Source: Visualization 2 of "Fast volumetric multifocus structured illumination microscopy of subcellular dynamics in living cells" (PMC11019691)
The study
The authors build a microscope that combines structured illumination (for finer lateral detail) with a multifocus grating that records seven focal planes in one camera exposure, and test it on cultured mammalian cells.

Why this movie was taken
It is the live-cell test on the endoplasmic reticulum (ER), without extra z-stepping. Cells, apparently COS-7 (the line named for the paper's other ER images), untreated apart from transfection, express an ER-targeted StayGold fluorescent protein, the only marker. Single panel: a maximum intensity projection of the reconstructed volume, seen in the xy-plane. Colour shows depth, not different molecules: the bar runs from 0 (red, then yellow and green) through blue to magenta and red at 1.8 µm. The 0 end is probably nearest the coverslip, but this is not stated. Planes are 264 nm apart; the field is about 30 × 30 µm. Volumes are about 0.43 s apart (2.3 per second), 60 frames, with the printed clock running from 0 to 25.252 s. Scale bar 4 µm.

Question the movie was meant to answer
What does the ER look like at different depths of a living cell, and what, if anything, changes in it over about 25 s?

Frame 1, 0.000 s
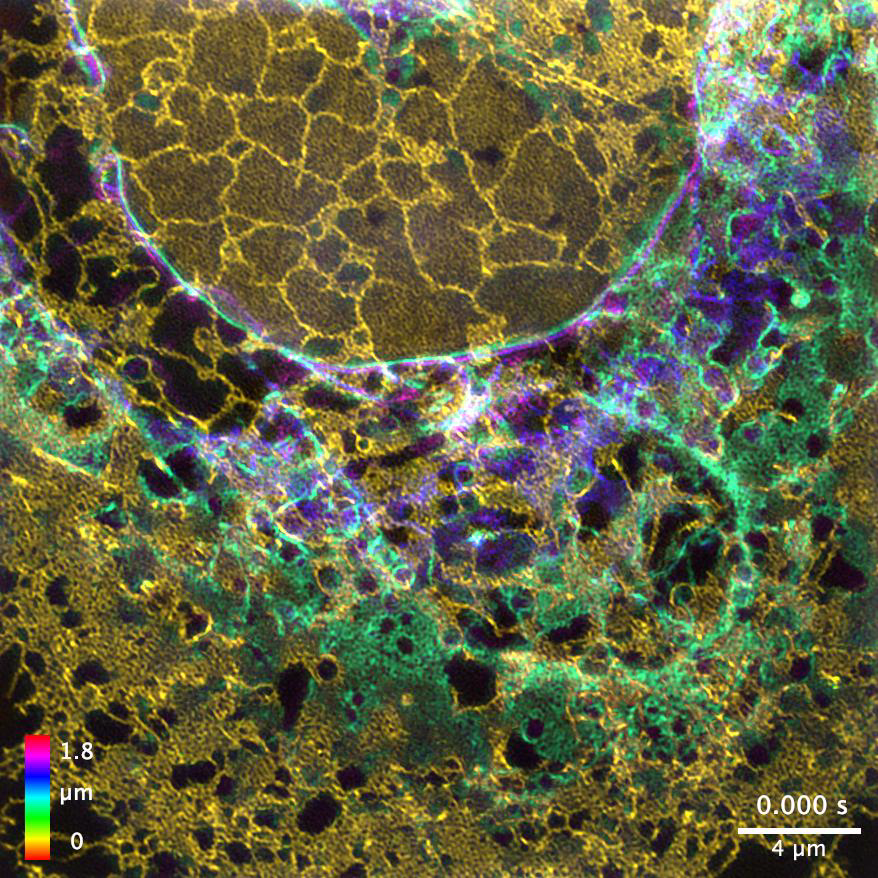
The endoplasmic reticulum is one continuous membrane system made of the nuclear envelope, flattened sheets and a network of tubules joined at junctions. It folds proteins, makes lipids, stores calcium and touches most other organelles. In other work, motors, growing microtubules and membrane-shaping proteins constantly extend, slide and fuse its tubules. Here, ER-targeted StayGold is the only marker, and an untreated cell is followed for about 25 s to see how the ER is arranged in depth and which parts remodel.

The cell appears spread and intact. The large rounded domain is most likely the nucleus, bounded by its envelope. The envelope's deeper levels lie slightly farther out, as expected if the nucleus widens upward from the coverslip. Beneath it, a sparse polygonal network of tubules with three-way junctions occupies the level nearest 0, probably squeezed between nucleus and basal membrane. Beside the nucleus, where the cell is thicker, the ER stacks through several levels as sheets and tangled tubules. Farther out it flattens into a dense, mostly low layer; its fine grain may partly come from reconstruction. Dark gaps are probably mitochondria, vesicles or droplets that exclude the marker, and some round ones are ringed by ER. Motion cannot be judged yet.

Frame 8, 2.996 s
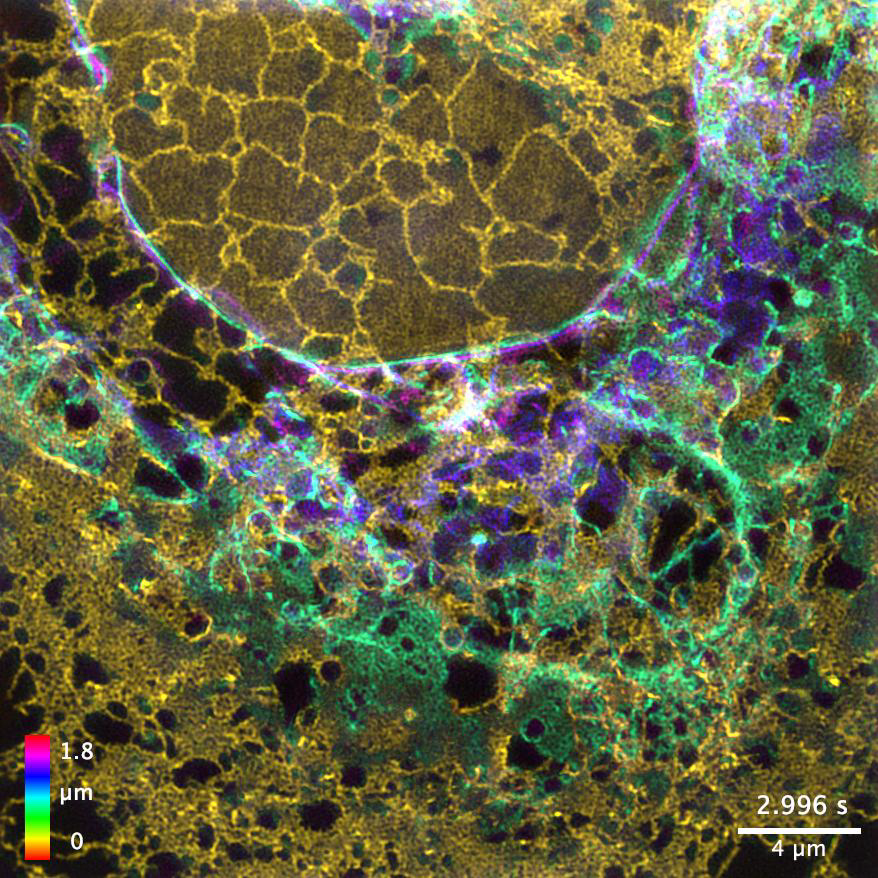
Within three seconds the ER beside the nucleus is already remodelling, while the nuclear envelope and most of the network beneath it hold their layout. At middle depths, a branched fan of tubules becomes distinct on the outer side of the stacked perinuclear ER. By about 1.7 s a tubule spans a nearby marker-free gap, and it persists. In the large cavity farther along, several fine strands give way to a more prominent, nearly straight tubule. Strands beside the nuclear flank also shift, opening a narrow space next to the envelope.

These changes probably combine tubule extension, sliding and junction rearrangement, driven by motors or microtubule growth. Organelles pushing the ER aside could contribute, and overlapping depths could hide an existing tubule; neither microtubules nor fusion is visible here. Under the nucleus, the polygons only adjust slightly, consistent with confinement or anchoring. Most larger marker-free bodies barely move, so the whole cell is not drifting.

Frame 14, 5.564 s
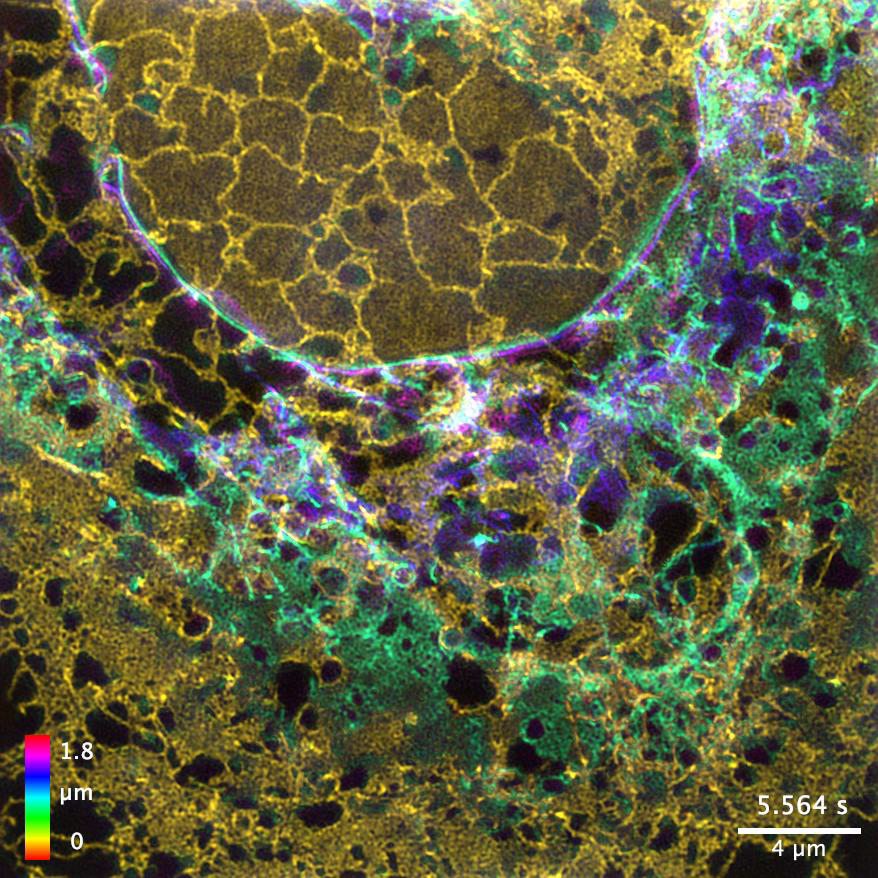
The thick perinuclear ER keeps remodelling faster than the network beneath the nucleus, but it changes piecemeal. In the large cavity, the straight mid-depth tubule stays, with a fine side strand running from it to the cavity's rim. A low strand that lay apart from it shifts until the two run side by side from about 5 s. The two tubules now divide the cavity like a wall, and the larger compartment gains open space, from about 1.6 to 1.9 µm². The curved ER band around the cavity loosens on its nuclear side, where small marker-free bodies and fine strands now interrupt it. The tubule spanning the smaller gap near the outer fan persists and gains branches.

Tension in the strands could draw them together, and sliding along microtubules or jostling by neighbouring organelles could do the same; tubules lying above one another in depth would look joined.

Beneath the nucleus, polygon edges bend and corners shift, yet most junctions persist, which strengthens the idea of confinement or anchoring. The envelope holds its outline, and several compact bright ER spots beside it stay put, so remodelling is local.

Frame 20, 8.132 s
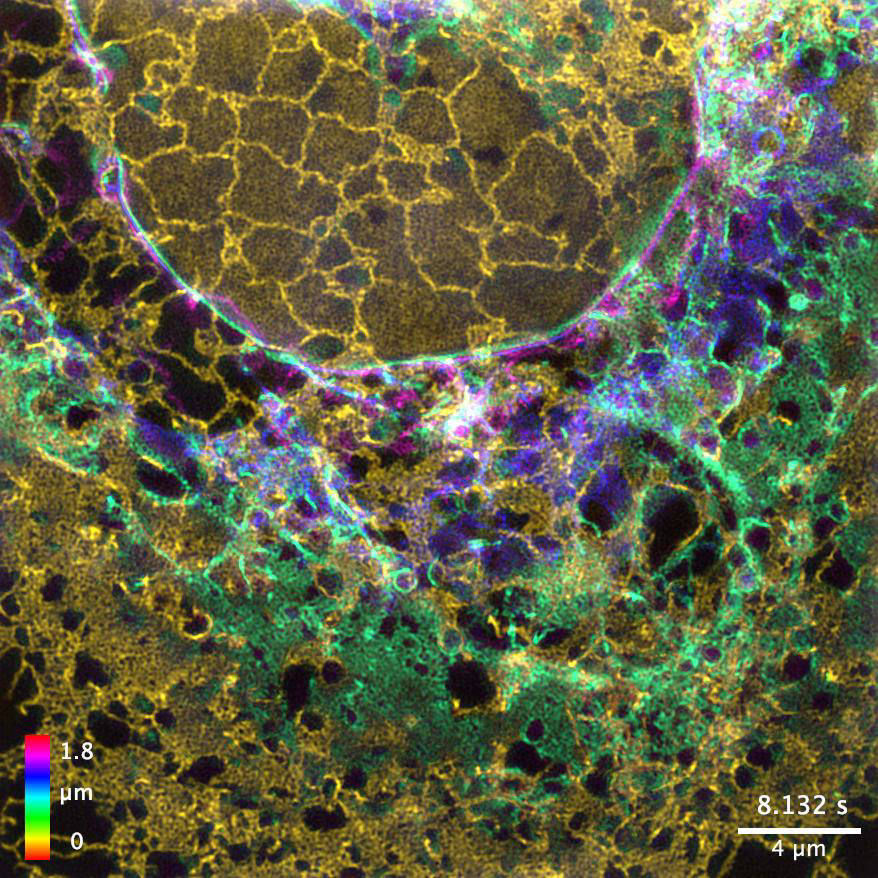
The perinuclear ER keeps exchanging open space for membrane, at several depths. Next to the large cavity, the curved ER band keeps a core about 0.5 µm wide, but a long marker-free space opens along its nuclear side, continuing the earlier loosening; the cavity's paired diagonal tubules remain. Closer to the nucleus, a finely perforated low patch of ER partly fills a neighbouring gap at about 6.4–7.3 s, and the gap then begins to reopen. Just outward, low tubules crossing a mid-depth gap thicken, while neighbouring mid-depth ER still looks like a broad sheet.

Local sliding or sheet–tubule conversion probably drives this, helped by organelles pushing membrane aside. Because the projection favours the brightest level, upper membrane moving away could also unmask lower ER. In the outer layer, one compact bright spot appears at about 6.4 s and has largely faded by 8.1 s, so not all such spots are fixed, although low-level signal drops across the whole field in that last step and an imaging change may add to the loss.

Beneath the nucleus, edges bend and small polygons reshape, but the main junctions persist. The envelope and large marker-free bodies also hold position, so remodelling remains local.

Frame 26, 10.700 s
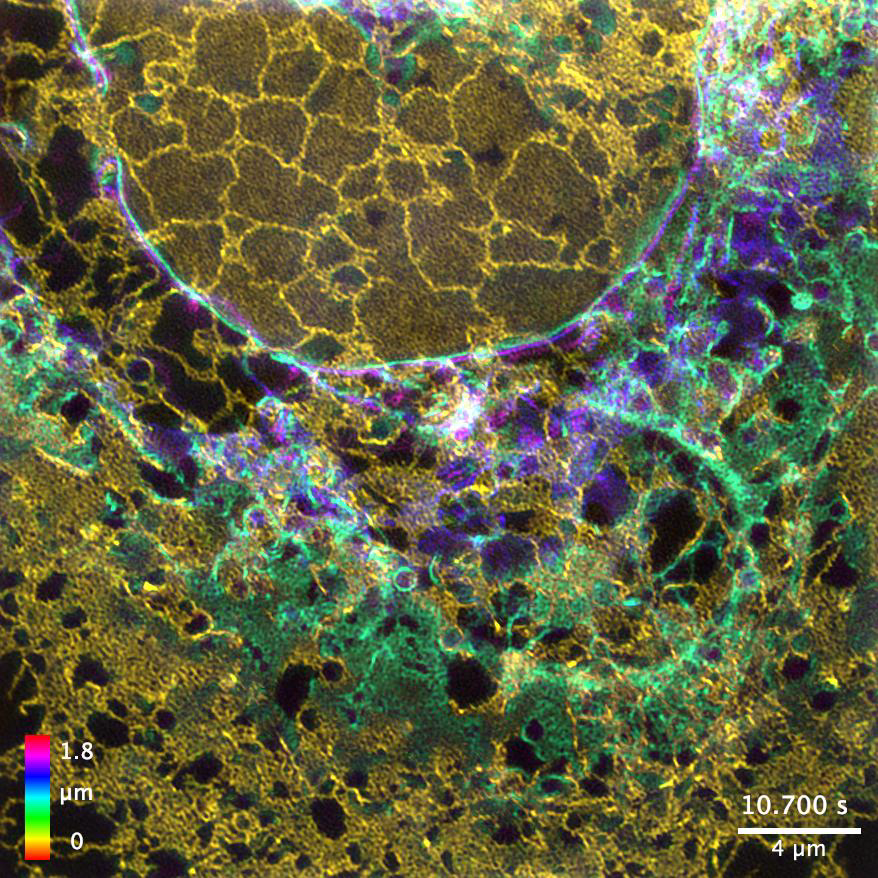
The perinuclear ER keeps remodelling, and some changes now reverse. The gap that the low perforated patch had partly filled opens again and becomes larger than before. The upper part of the curved band beside the large cavity becomes slightly broader and more continuous from about 9.4 s, while fine low strands divide the long space on its nuclear side, so the earlier opening was not a lasting retreat of membrane. Inside the cavity, the low strand separates more clearly from the mid-depth tubule it runs beside, and the side strand still reaches the rim. Outward, the tubule across the smaller gap persists, and a thicker strand emerges within the neighbouring mid-depth sheet.

Membrane is probably sliding and being redistributed locally between sheets and tubules, although neighbouring organelles may be pushing it back and forth. The highest-level signal weakens across widely separated regions at the last time point, more likely an imaging change than ER descending.

Beneath the nucleus, edges bend slightly but the main junctions endure. The envelope, a ring-wrapped body and a bright ER spot beside the nucleus also hold position.

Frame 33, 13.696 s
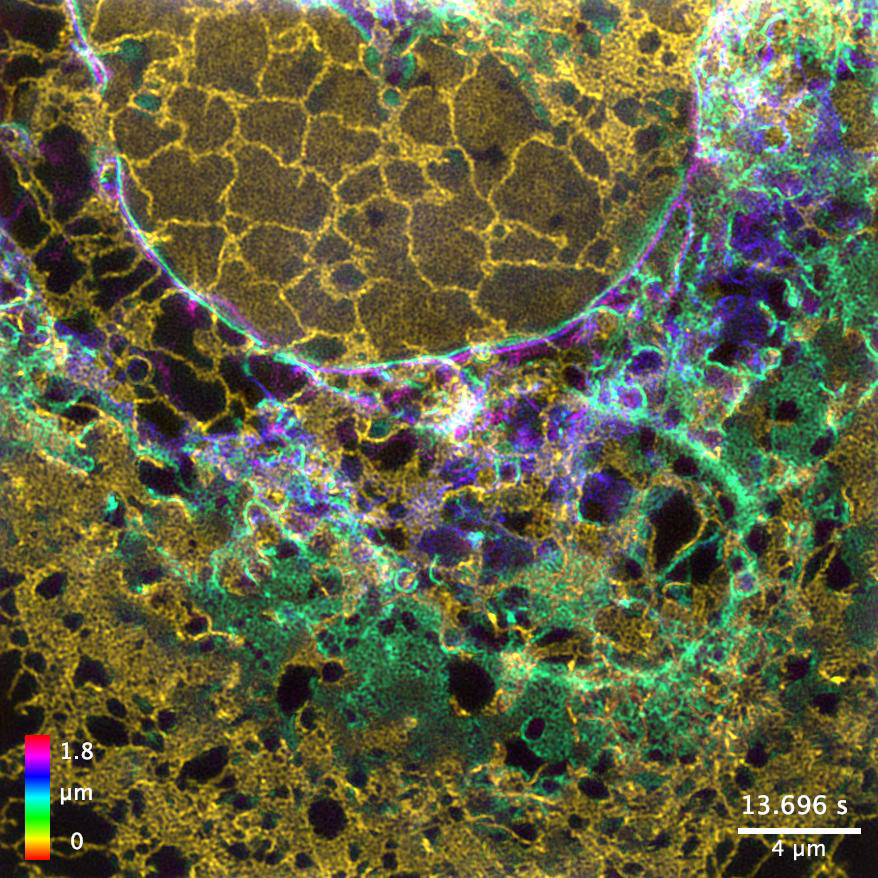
The perinuclear ER keeps rearranging around the organelles it encloses, and the clearest changes are now between the nucleus and the inner end of the curved band. There, mid-to-high membrane sharpens from about 12 s into closed rings around small rounded bodies that already had partial rims, probably vesicles or other organelles that the ER wraps or that press into it. One of them shifts by about half a micrometre along the band between 10.7 and 12.8 s and then stays, so the rim becomes complete as the body settles; a small change in its depth would look similar.

The curved band stays broad, with several rounded gaps still along its nuclear side. In the large cavity, the diagonal tubule and its low partner persist, and the fine side strand still links them to the rim, enclosing a small polygon. The thicker strand seen within the outer mid-depth sheet loses contrast as the sheet becomes more uniform, so it was probably a transient fold or a tubule overlying it. Along the nuclear flank, loose parallel strands give way to one distinct curved strand.

Beneath the nucleus, the main junctions still hold despite slight bending, and the envelope is steady, so remodelling remains local.

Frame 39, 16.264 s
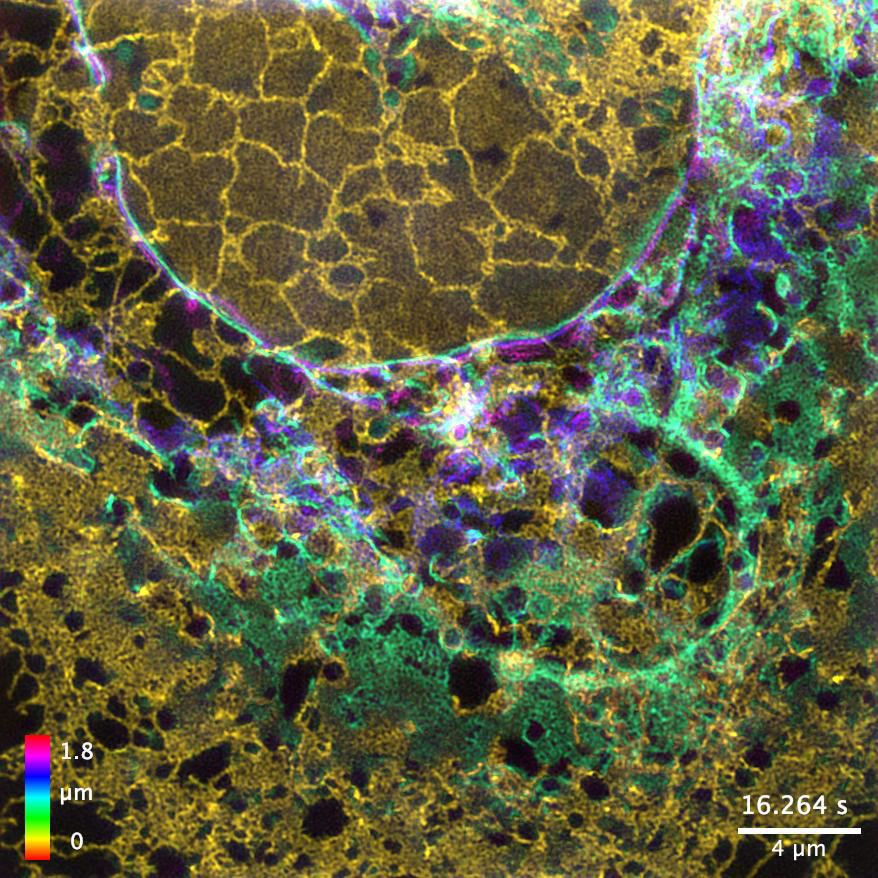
The perinuclear ER builds a new link in its layout: from about 15.4 s, mid-to-high strands gather between the nuclear flank and the curved band, and by 16.3 s they form a distinct branch that meets the band from its nuclear side. ER strands probably slid together or were drawn along microtubules, but the projection cannot show whether the branch has fused with the band or only crosses it. The closed rings near the band's inner end lose their clear outlines meanwhile, but the main enclosed body stays in place, so only its rim has loosened.

In the large cavity, the diagonal tubules persist while the small polygon between them, the fine side strand and the rim shrinks: the side strand drifts toward the tubules, and from about 15 s a low strand rises from the rim to meet them. In other COS-7 cells, membrane tension slides junctions and shrinks such loops until they close [PMC11494354], which probably applies here. The curved band itself stays continuous.

Beneath the nucleus, a few edges bow and small polygons near the centre narrow, but the main junctions hold. The envelope and the larger marker-free bodies also keep their positions, so the new branch reflects local remodelling rather than cell movement.

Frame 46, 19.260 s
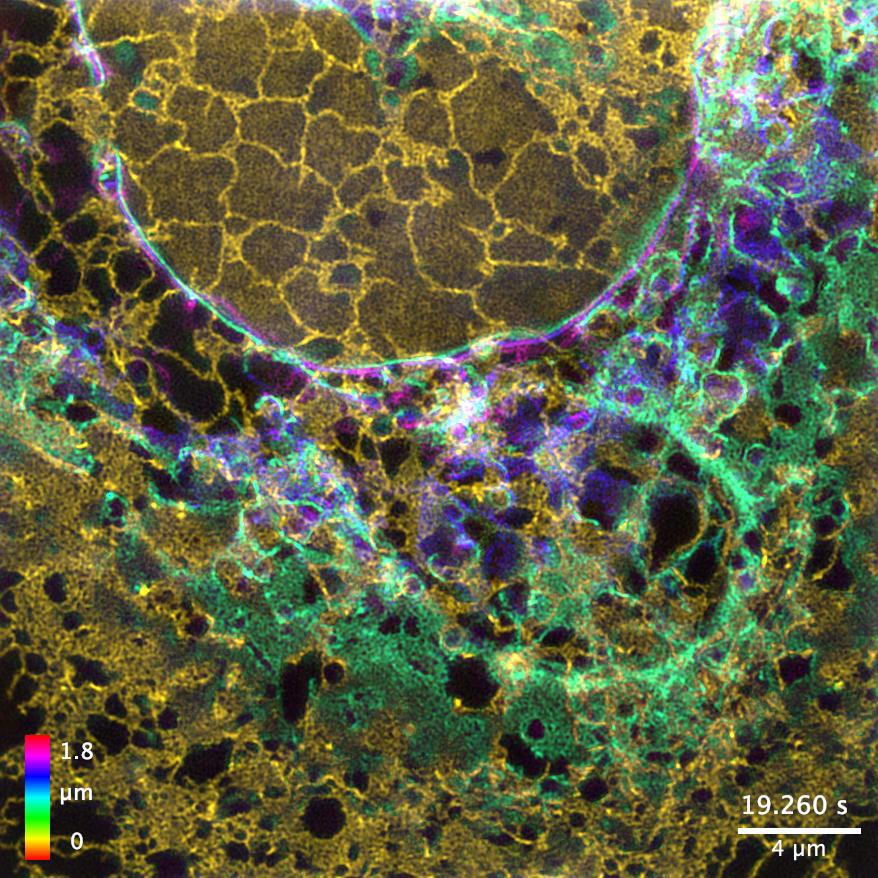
The perinuclear ER completes a small loop closure in the large cavity. The polygon between the diagonal tubules, the side strand and the rim narrows to a sliver at about 17–18 s and is no longer resolved at 19.3 s, so the strands now lie together. Tension pulling junctions together would explain this; fusion itself is not shown, and overlap in depth could hide a remaining gap.

The branch built earlier lasts at least three seconds but loosens from a compact strand into several roughly parallel ones. Persistence favours a real structural link or a shared track such as a microtubule bundle, though fusion with the curved band remains unproven. Just outside the branch, mid-depth ER more clearly encircles a rounded region, probably an organelle. A marker-free crescent lengthens along the band's inner edge, and from about 18 s a low strand runs beside the band, probably as membrane slides sideways or is displaced.

On the nucleus's opposite flank, closely spaced fine strands spread into open polygons. Mid-depth signal gains on low signal over much of the field, more likely a slow focus or brightness change than ER rising. Beneath the nucleus, most junctions and the envelope hold, again pointing to local remodelling.

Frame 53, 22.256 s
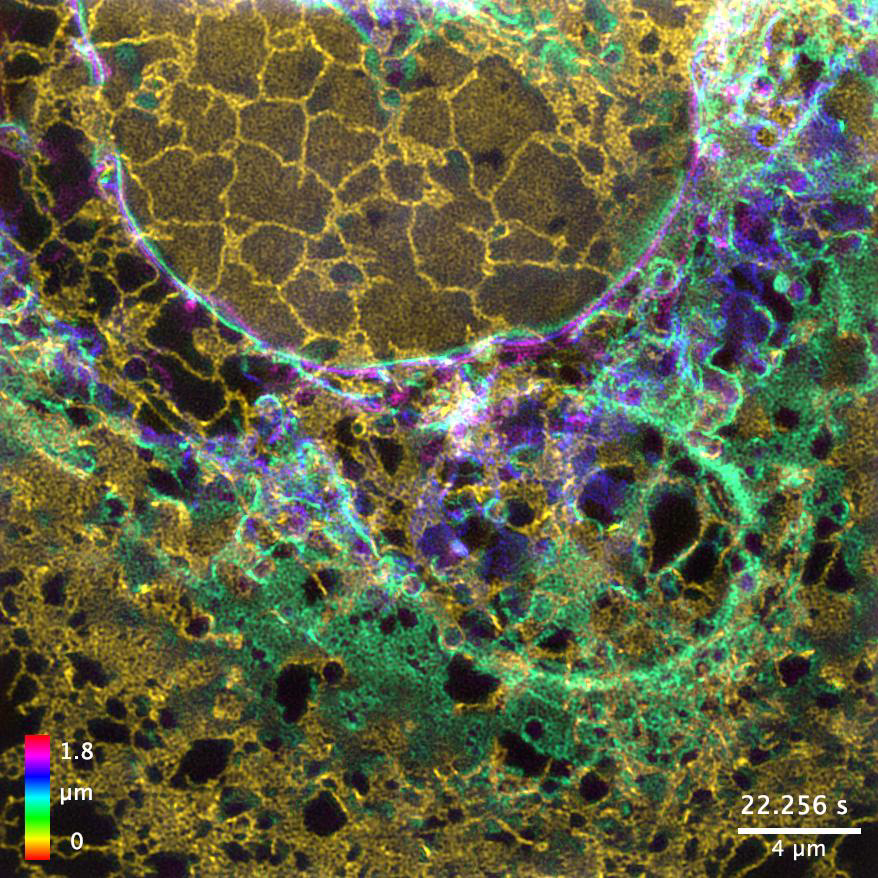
The perinuclear ER keeps redistributing membrane, and the curved band partly recovers after a local loosening. Its marker-free crescent persists at first, then the lower part fills in over the second half of the interval, leaving only a narrow slit near the upper bend. Such reversals suggest membrane sliding back, or an organelle moving away, more than net growth or loss of ER. In the cavity, the low and mid-depth strands that ran side by side draw together into what looks like a single tubule by about 22 s, the next step after the loop closed; they may have merged or may only lie one above the other.

The branch between band and nucleus survives, now about six seconds old, but its strands splay into a small mesh where they meet the band. That favours a multi-strand link over a single tubule, though fusion is still unproven. Beside it, ER still encircles the rounded region.

Higher along the same nuclear flank, a nearly straight mid-depth strand emerges late, probably ER aligning along a microtubule, although clearing of overlying membrane could also expose it. Most junctions beneath the nucleus and the envelope endure.

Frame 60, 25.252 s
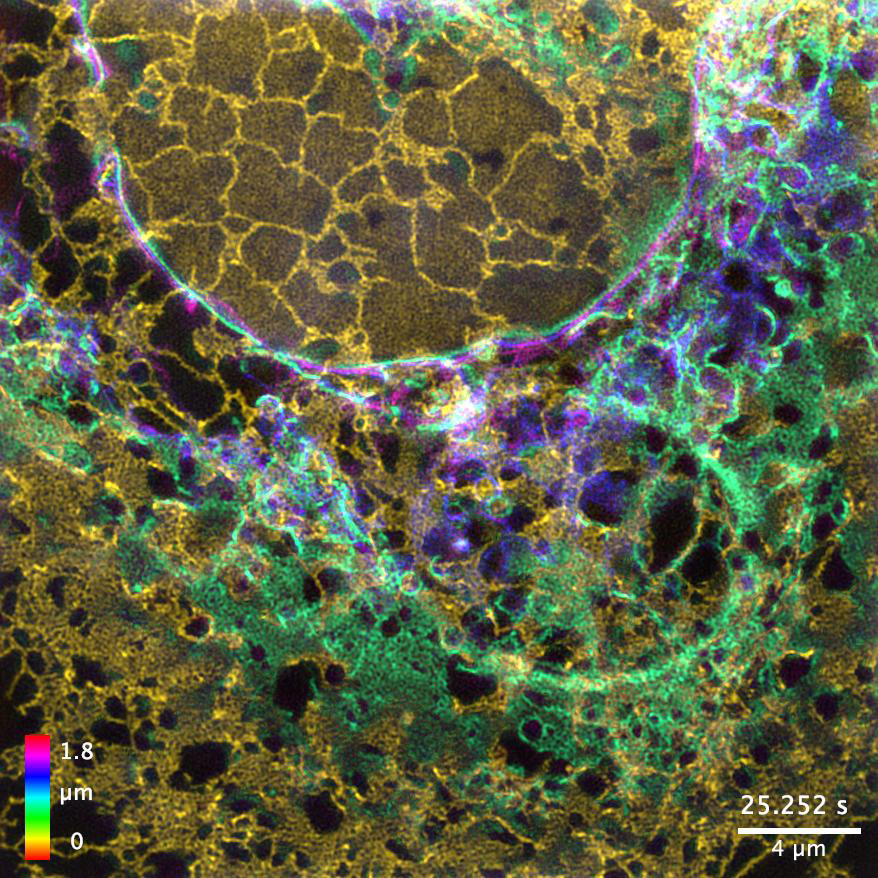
The perinuclear ER ends the recording still remodelling. Higher along the nuclear flank, the nearly straight mid-depth strand breaks up into curved, branching strands by the end, so that alignment lasted only seconds, as expected if a tubule leaves its track or neighbouring organelles bend it. The branch to the curved band survives in thinner form, now about nine seconds old, and still borders the encircled rounded region.

In the large cavity, the long-lived diagonal strand, now looking like one tubule, bows and continues along the cavity's outer side, while the main space narrows slightly and the one across the tubule becomes rounder. An organelle or a slackening tubule could do this. The slit inside the curved band persists, so its recovery stays incomplete.

Beneath the nucleus, edges bend but most junctions endure, and the envelope holds its outline. Over nearly the whole recording, the ER pattern there keeps a correlation of about 0.5 with itself, against about 0.2 beside the nucleus, so the thick perinuclear ER rearranges locally and often reversibly within a more stable framework. Mid-depth signal has also gained over the flat outer layer, probably a slow focus or brightness change rather than ER rising. Confinement probably steadies the basal network, but microtubules, fusion and organelle identities remain unseen.

